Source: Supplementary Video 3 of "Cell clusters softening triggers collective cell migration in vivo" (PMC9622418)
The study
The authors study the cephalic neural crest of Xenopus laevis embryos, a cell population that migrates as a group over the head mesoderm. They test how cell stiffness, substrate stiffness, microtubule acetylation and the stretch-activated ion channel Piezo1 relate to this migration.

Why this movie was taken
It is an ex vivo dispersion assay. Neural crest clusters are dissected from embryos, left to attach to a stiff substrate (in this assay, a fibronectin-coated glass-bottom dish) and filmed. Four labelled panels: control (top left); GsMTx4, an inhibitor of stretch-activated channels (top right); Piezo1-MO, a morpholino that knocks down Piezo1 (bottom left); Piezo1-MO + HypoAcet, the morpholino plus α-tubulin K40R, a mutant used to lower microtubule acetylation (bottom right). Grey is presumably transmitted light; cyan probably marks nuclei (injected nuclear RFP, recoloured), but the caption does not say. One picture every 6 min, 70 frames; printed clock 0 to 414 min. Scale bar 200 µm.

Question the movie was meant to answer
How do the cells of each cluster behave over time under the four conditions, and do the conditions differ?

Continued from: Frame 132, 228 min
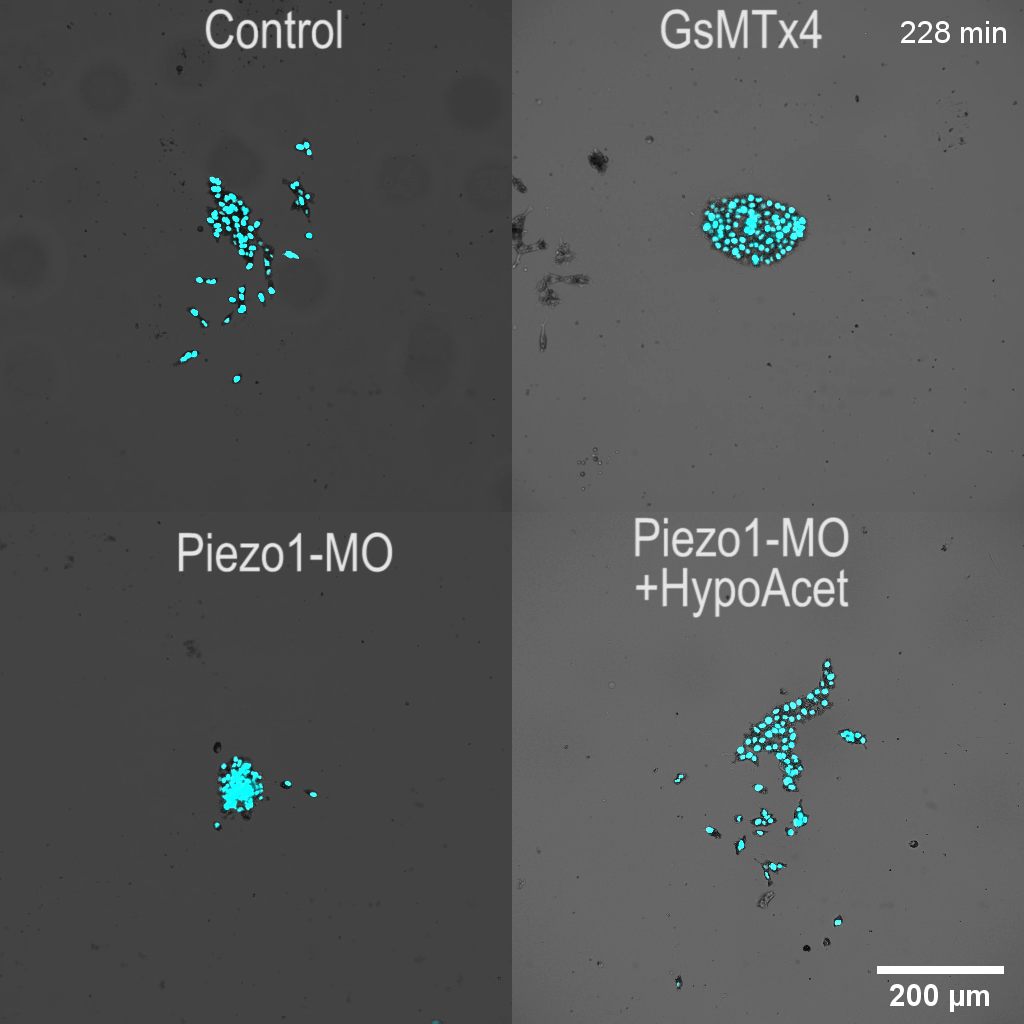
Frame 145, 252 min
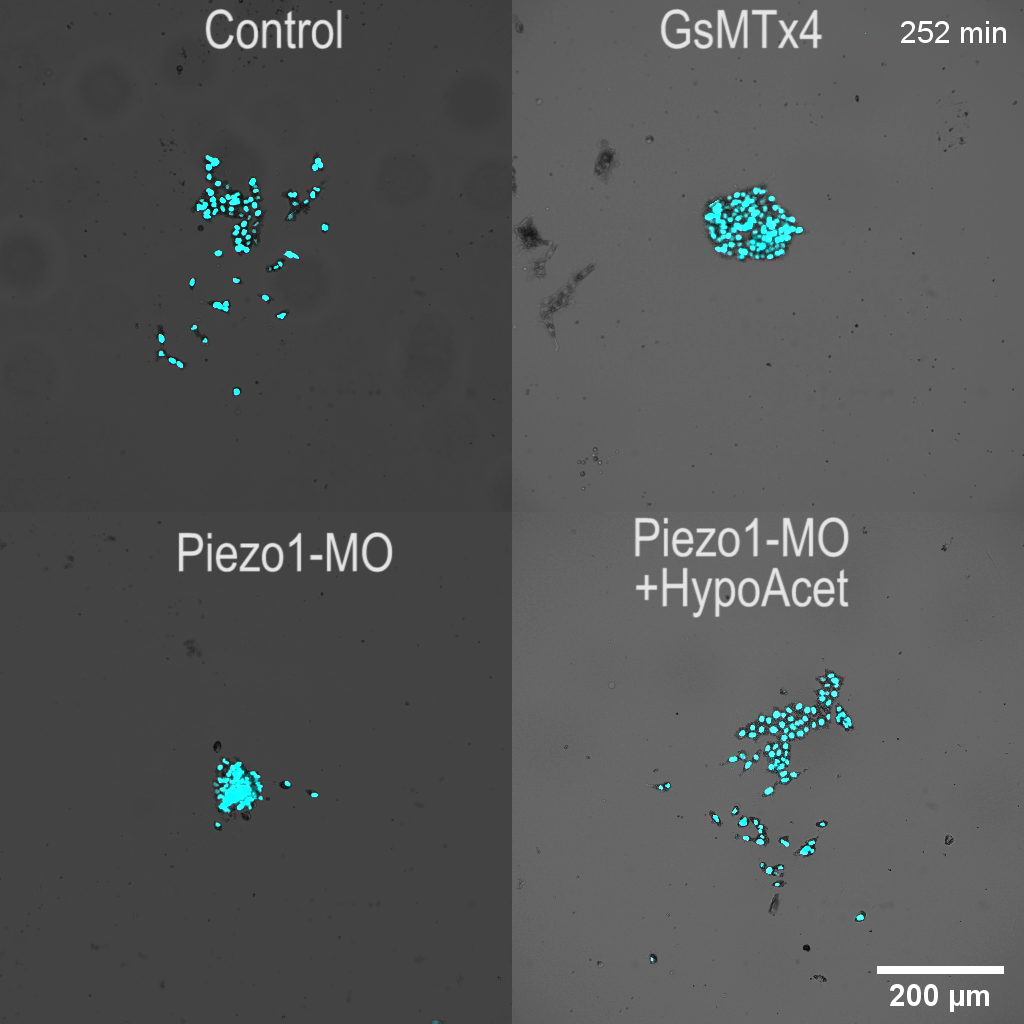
Control cells are now loosening their core, not only its edge: the spindle opens into a branched mass with thin gaps, as if cells pull in several directions on the remaining contacts. The trailing file breaks, its base draws back into the core, and one outer piece stops beside a bright elongated body that has not moved since the start and has no visible cytoplasm, so it is probably debris or a dead remnant rather than a migrating cell. Farther out, one member of a pair leaves its partner and travels roughly 65 µm, almost 3 µm/min, to a satellite group that spreads apart. The far single moves only about 20 µm, so pauses remain common.

GsMTx4 cells shorten their sheet slightly and crowd together without losing a labelled cell, so tension still reshapes the whole. Nearby unlabelled clumps rejoin into a strand, so their earlier splitting was reversible. Piezo1-MO cells scarcely change, which argues for stable cohesion or weak outward traction.

Piezo1-MO + HypoAcet cells recapture the right flank group onto the sheet's upper arm, while cells loosen from its opposite flank. Distant singles still move about 35-55 µm, so contact stays reversible without stopping escape.

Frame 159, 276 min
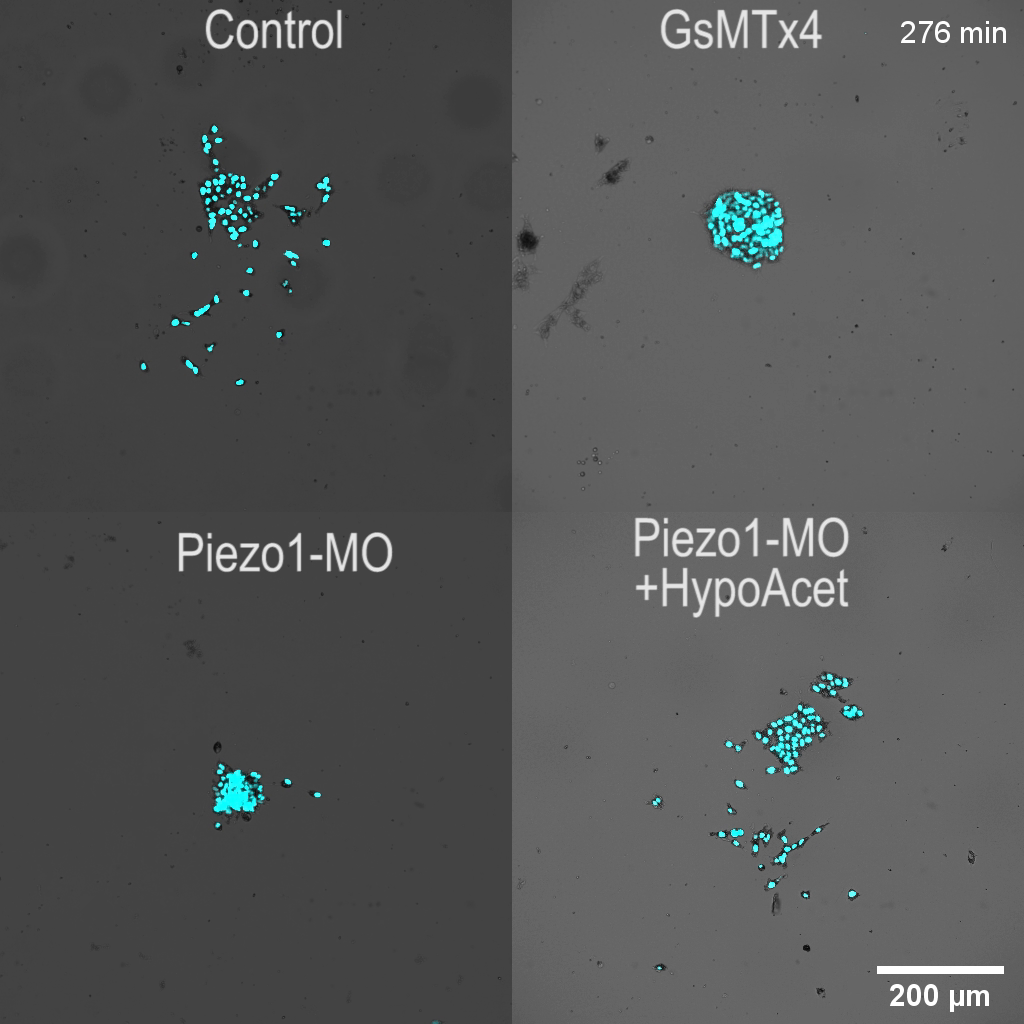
Neural crest cells again show that contraction and separation can happen together. Control cells gather the loosened core into a broad patch, filling most of its gaps, so the branching I read as core break-up was partly reversible. Its edge still pulls outward: the upper cells advance about 50 µm on a thinning chain and a side arm extends. One free cell returns about 40 µm toward the core, while others below link into a file, perhaps through co-attraction.

GsMTx4 cells draw in one end of their sheet by about 30 µm and round to roughly 120 µm across, close to the starting width. No labelled cell leaves, so junctions still transmit tension. Piezo1-MO cells barely change; the outliers move only a few micrometres.

Piezo1-MO + HypoAcet cells break the upper arm from the sheet, leaving two free groups and undoing the recent recapture. The remaining sheet compacts, probably by recoil once those contacts yield, while scattered cells below join into spindly chains.

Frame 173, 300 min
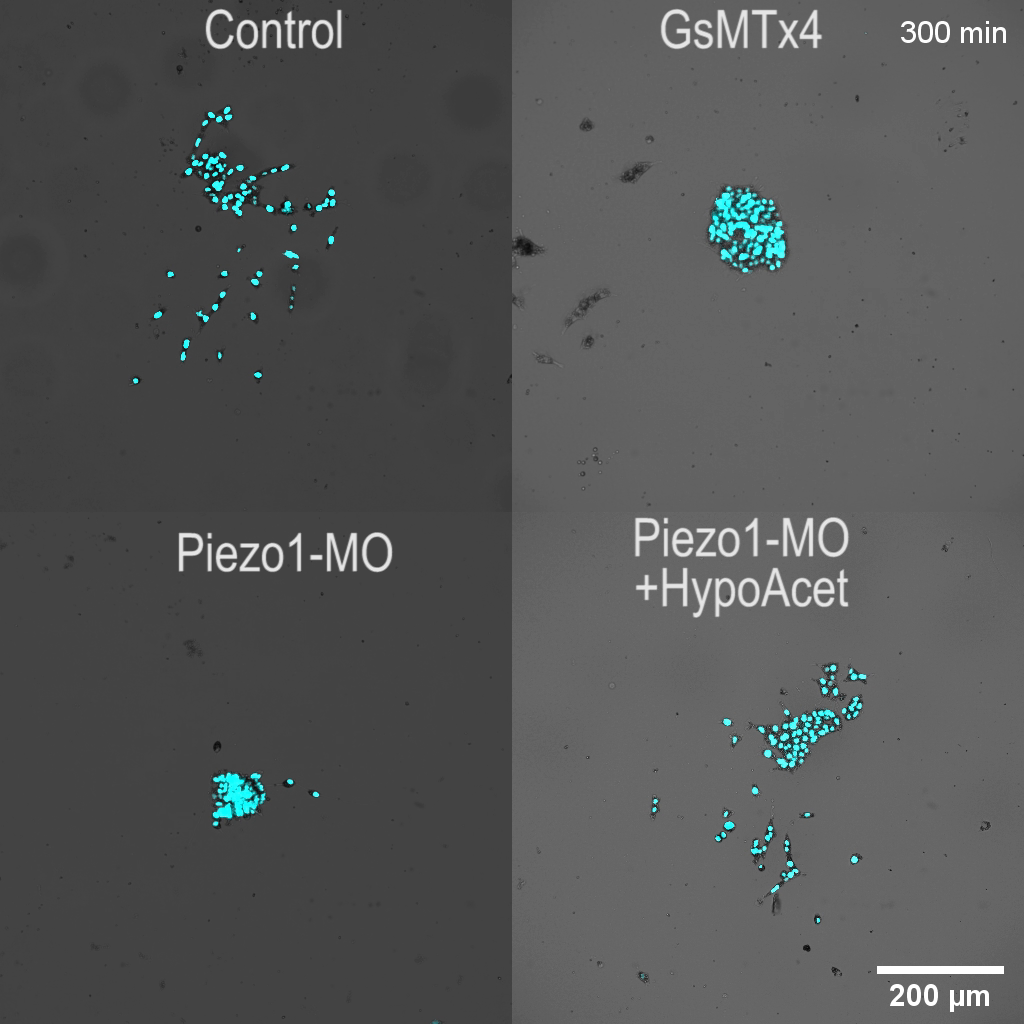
Control cells lead by a chain, and their core now follows it. The upper chain advances about 35 µm and hooks over, while the core slides roughly 30-40 µm the same way and narrows into a slanting band, probably towed through surviving junctions. On its opposite flank, a core cell and a clump bridge the gap to the right-hand satellites, forming an almost continuous file. Farther out, the file below loses its end cell, so contact-making and release still run in parallel.

GsMTx4 cells lengthen their sheet slightly and space out their nuclei, with a small nucleus-poor patch inside. This looks like relaxation or spreading; still no labelled cell leaves. The unlabelled strand nearby splits again.

Piezo1-MO cells pull in a projection on top of the mound and extend to touch the outlier below it; other outliers stay put, consistent with retained cohesion.

Piezo1-MO + HypoAcet cells split the upper free group, while the sheet elongates and reaches the other one. Lower chains break into shorter pieces, and two singles travel about 45-55 µm, so dispersal continues without simple net separation.

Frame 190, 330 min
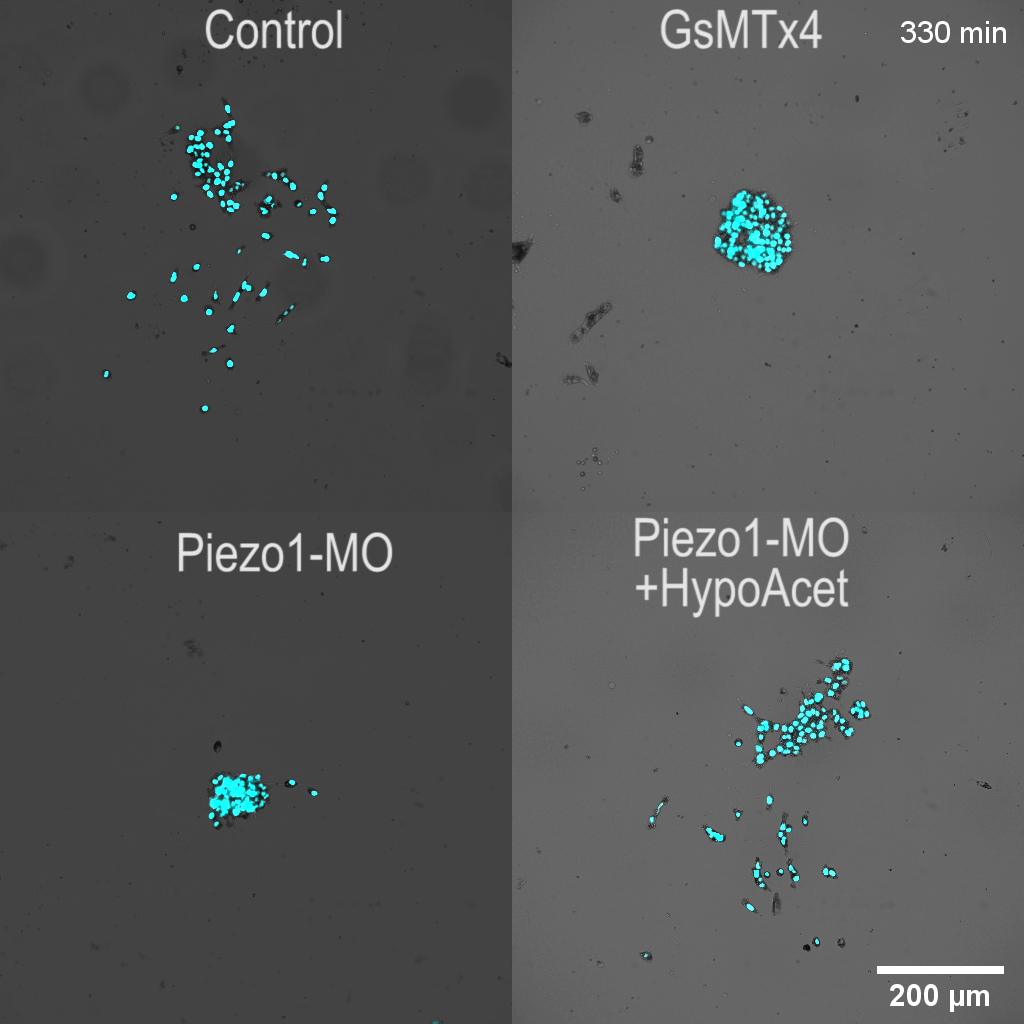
Control cells now reshape by recapture on one side and release on the other. The core extends up to the hooked chain and absorbs most of it, so the leading cells were not escaping. The side arm and the file toward the right-hand satellites lose their links to the core, making that bridge transient. Below, a pair separates: one member keeps heading outward for about 85-90 µm, nearly 3 µm/min, and two other outer singles gain roughly 50 µm. Sustained directional runs after contact loss fit contact inhibition of locomotion.

GsMTx4 cells shift their sheet about 10 µm and shed no labelled cell; one nearby unlabelled clump stretches, then divides. Piezo1-MO cells broaden their mound slightly, while the outliers stay in place.

Piezo1-MO + HypoAcet cells reattach the upper groups as a long arm, while the sheet's lower end opens around a gap. Below, a brief file forms and breaks, and an outer single returns about 45 µm to end as part of a pair. Contacts there remain weak but readily remade.

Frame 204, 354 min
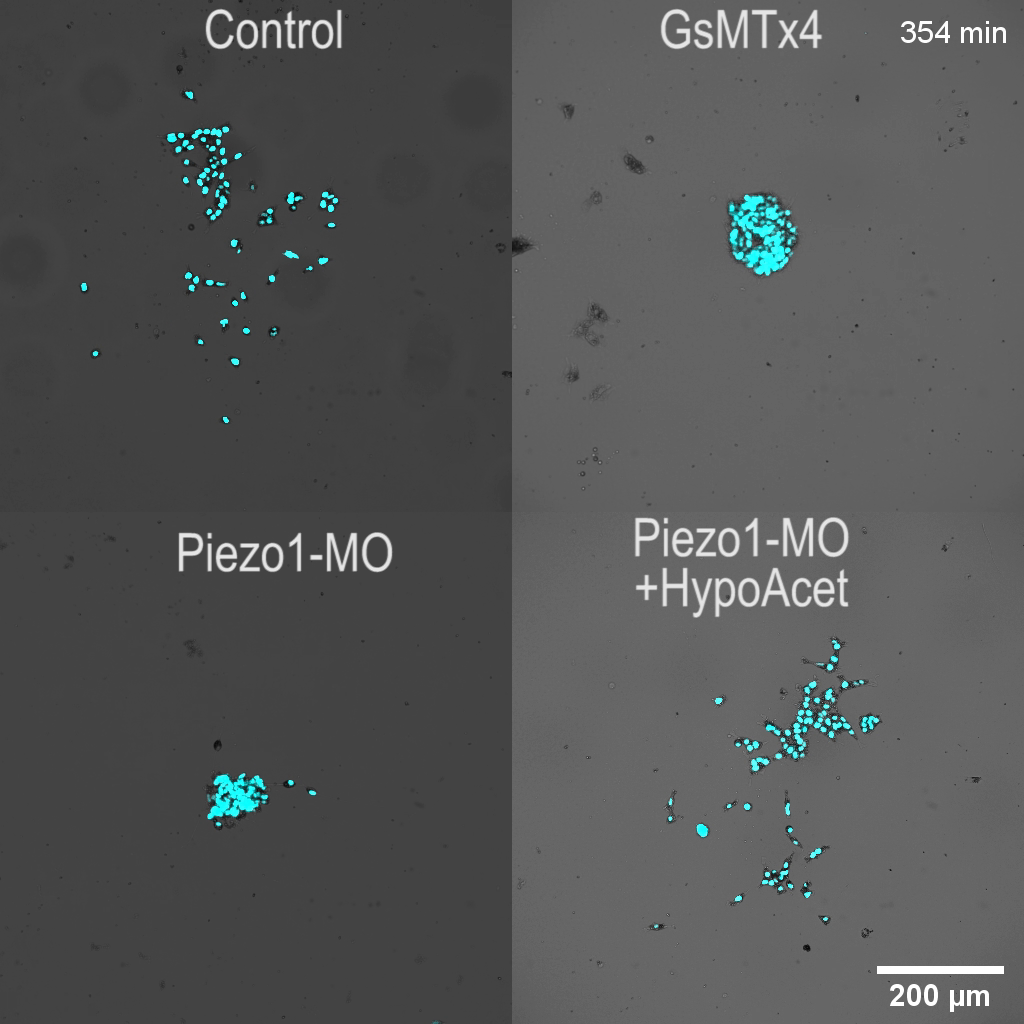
Control cells now escape even from the chain that the core seemed to have recaptured. The tip cell breaks off and runs sideways about 60 µm, more than 2.5 µm/min, so my earlier statement that the leading cells were not escaping was premature. It does not stay alone: it meets a dim free cell coming the other way by about 348 min and the two remain together, so a collision here ends in contact rather than repulsion. An outer single moves about 75 µm farther away, while the right-hand satellites gather into tight clumps and scattered cells below form a short file. Contact release and cohesion thus coexist.

GsMTx4 cells draw in one flank by about 25 µm while the opposite one barely advances, narrowing the sheet to roughly 105 µm around a persistent nucleus-poor patch. No labelled cell leaves, so the pull still reshapes the sheet rather than freeing cells. Piezo1-MO cells scarcely change, and their outliers stay put.

Piezo1-MO + HypoAcet cells thin and break the arm near its tip, while the opposite end loosens into small groups. A single there travels about 50 µm outward. Below, some cells cluster loosely and one small group balls up, its nuclei merging into one mass, probably by compaction or stacking, though dying cells could look similar.

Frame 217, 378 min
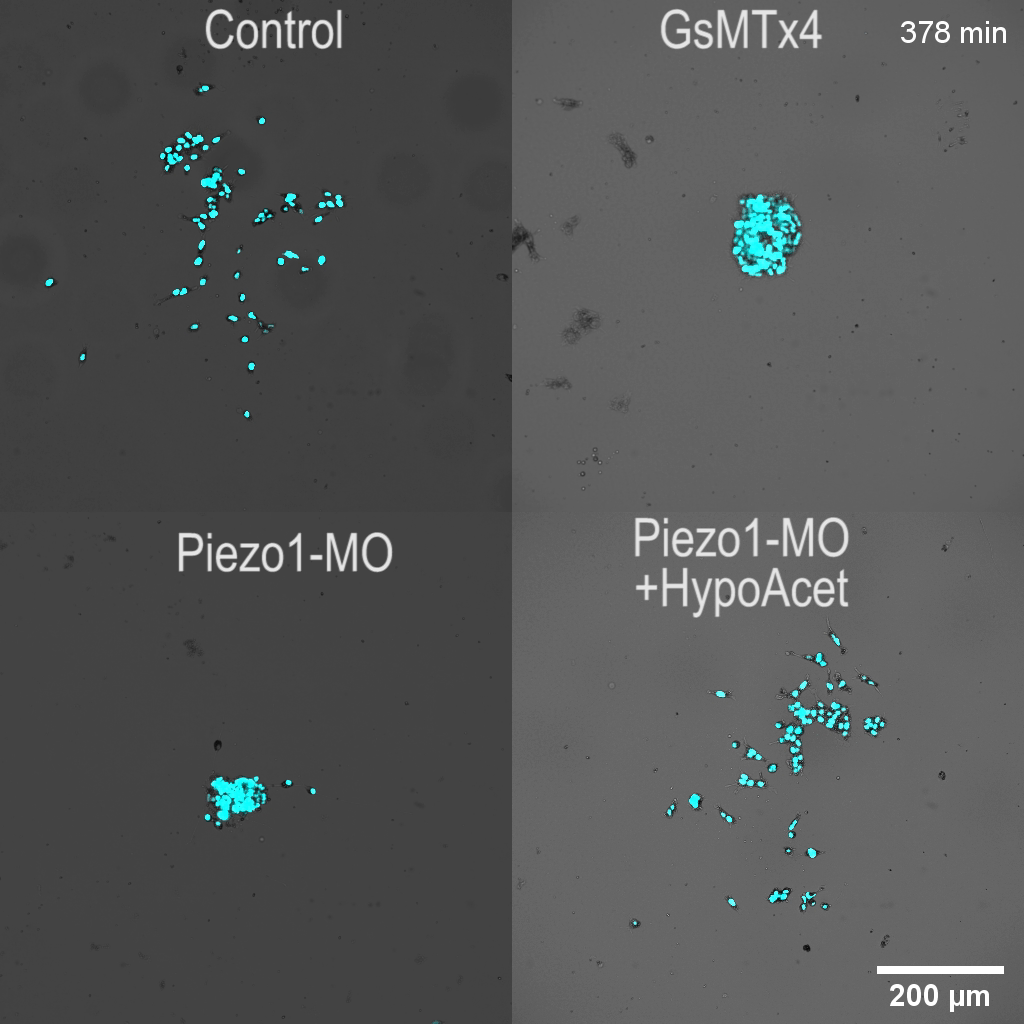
Control cells divide their core: the band narrows at its middle until an upper cluster and a lower one are joined by only a few cells, if at all. The core's upper corner also sheds a cell that runs about 60 µm outward, and the far single gains about 55 µm. Below, groups open into two files of spaced cells, one trailing from the core, consistent with repulsion on contact balanced by short-range attraction.

GsMTx4 cells bulge slightly along one flank and keep their nucleus-poor patch, but no labelled cell leaves. Piezo1-MO cells and their outliers scarcely change.

Piezo1-MO + HypoAcet cells split their sheet at both ends: the upper arm scatters into spindly singles and small groups, while cells on the lower flank separate from a compact remnant. The balled group travels about 45-50 µm and becomes lobed, so compaction or stacking now looks likelier than death. Farther below, a loose cluster lines up, tightens and divides in two, showing that contacts still form and fail.

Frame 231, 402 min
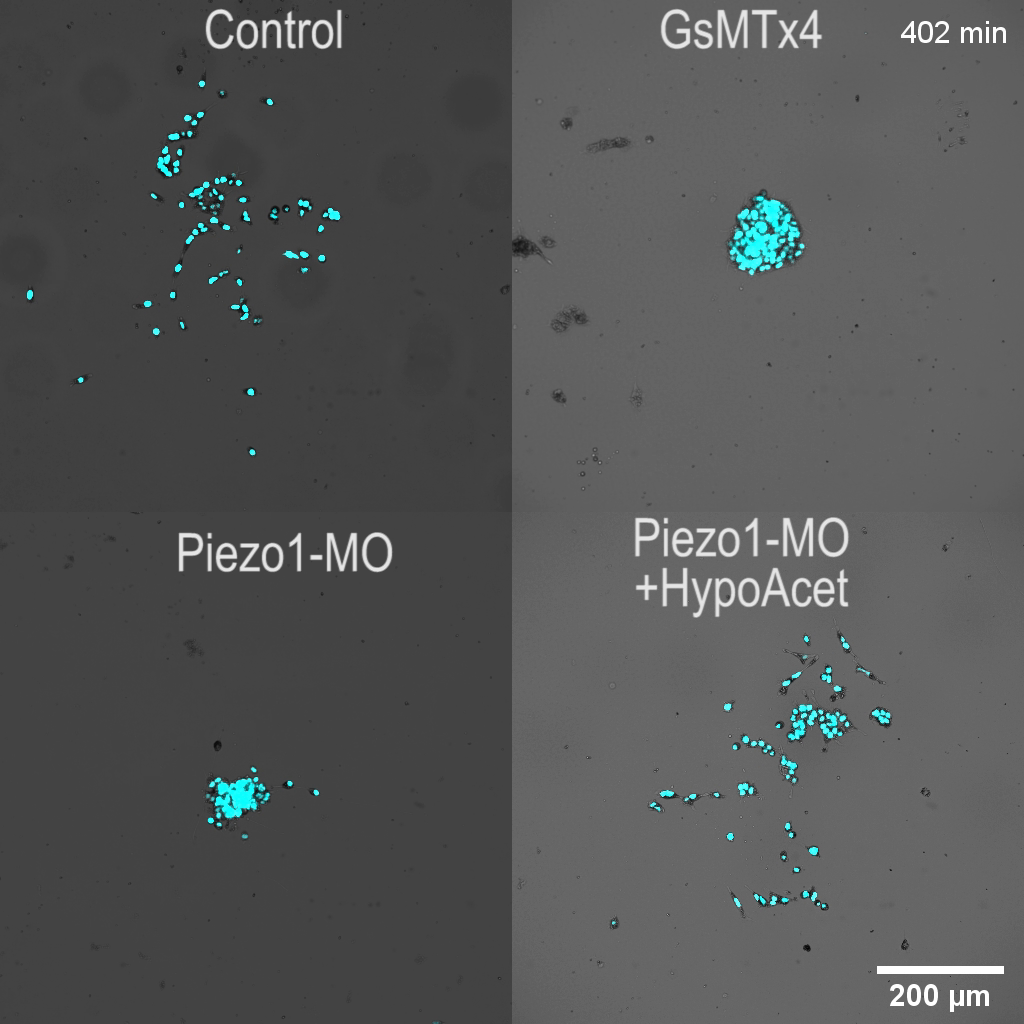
Control cells complete the split of their core. The upper cluster draws into a chain ending in a dense clump, while the lower one opens into loose arcs around small gaps. The files below shorten, then one re-extends in a curve, so contacts still reform as far singles move about 35-60 µm outward.

GsMTx4 cells widen their sheet back to about 115-120 µm and fill the nucleus-poor patch, so it was a reversible thinning rather than a lasting rupture. No labelled cell leaves. Piezo1-MO cells hold their mound; one dim nucleus appears just below it, perhaps a late release, and the older outliers barely move.

Piezo1-MO + HypoAcet cells separate their lower arm from the remnant sheet. The balled group appears to open into a file, further favouring compaction over death, and the divided cells farther below realign into a row. Dispersal here resembles control rather than Piezo1-MO, consistent with reduced acetylation offsetting Piezo1 loss, but the head start and single clusters limit that inference.

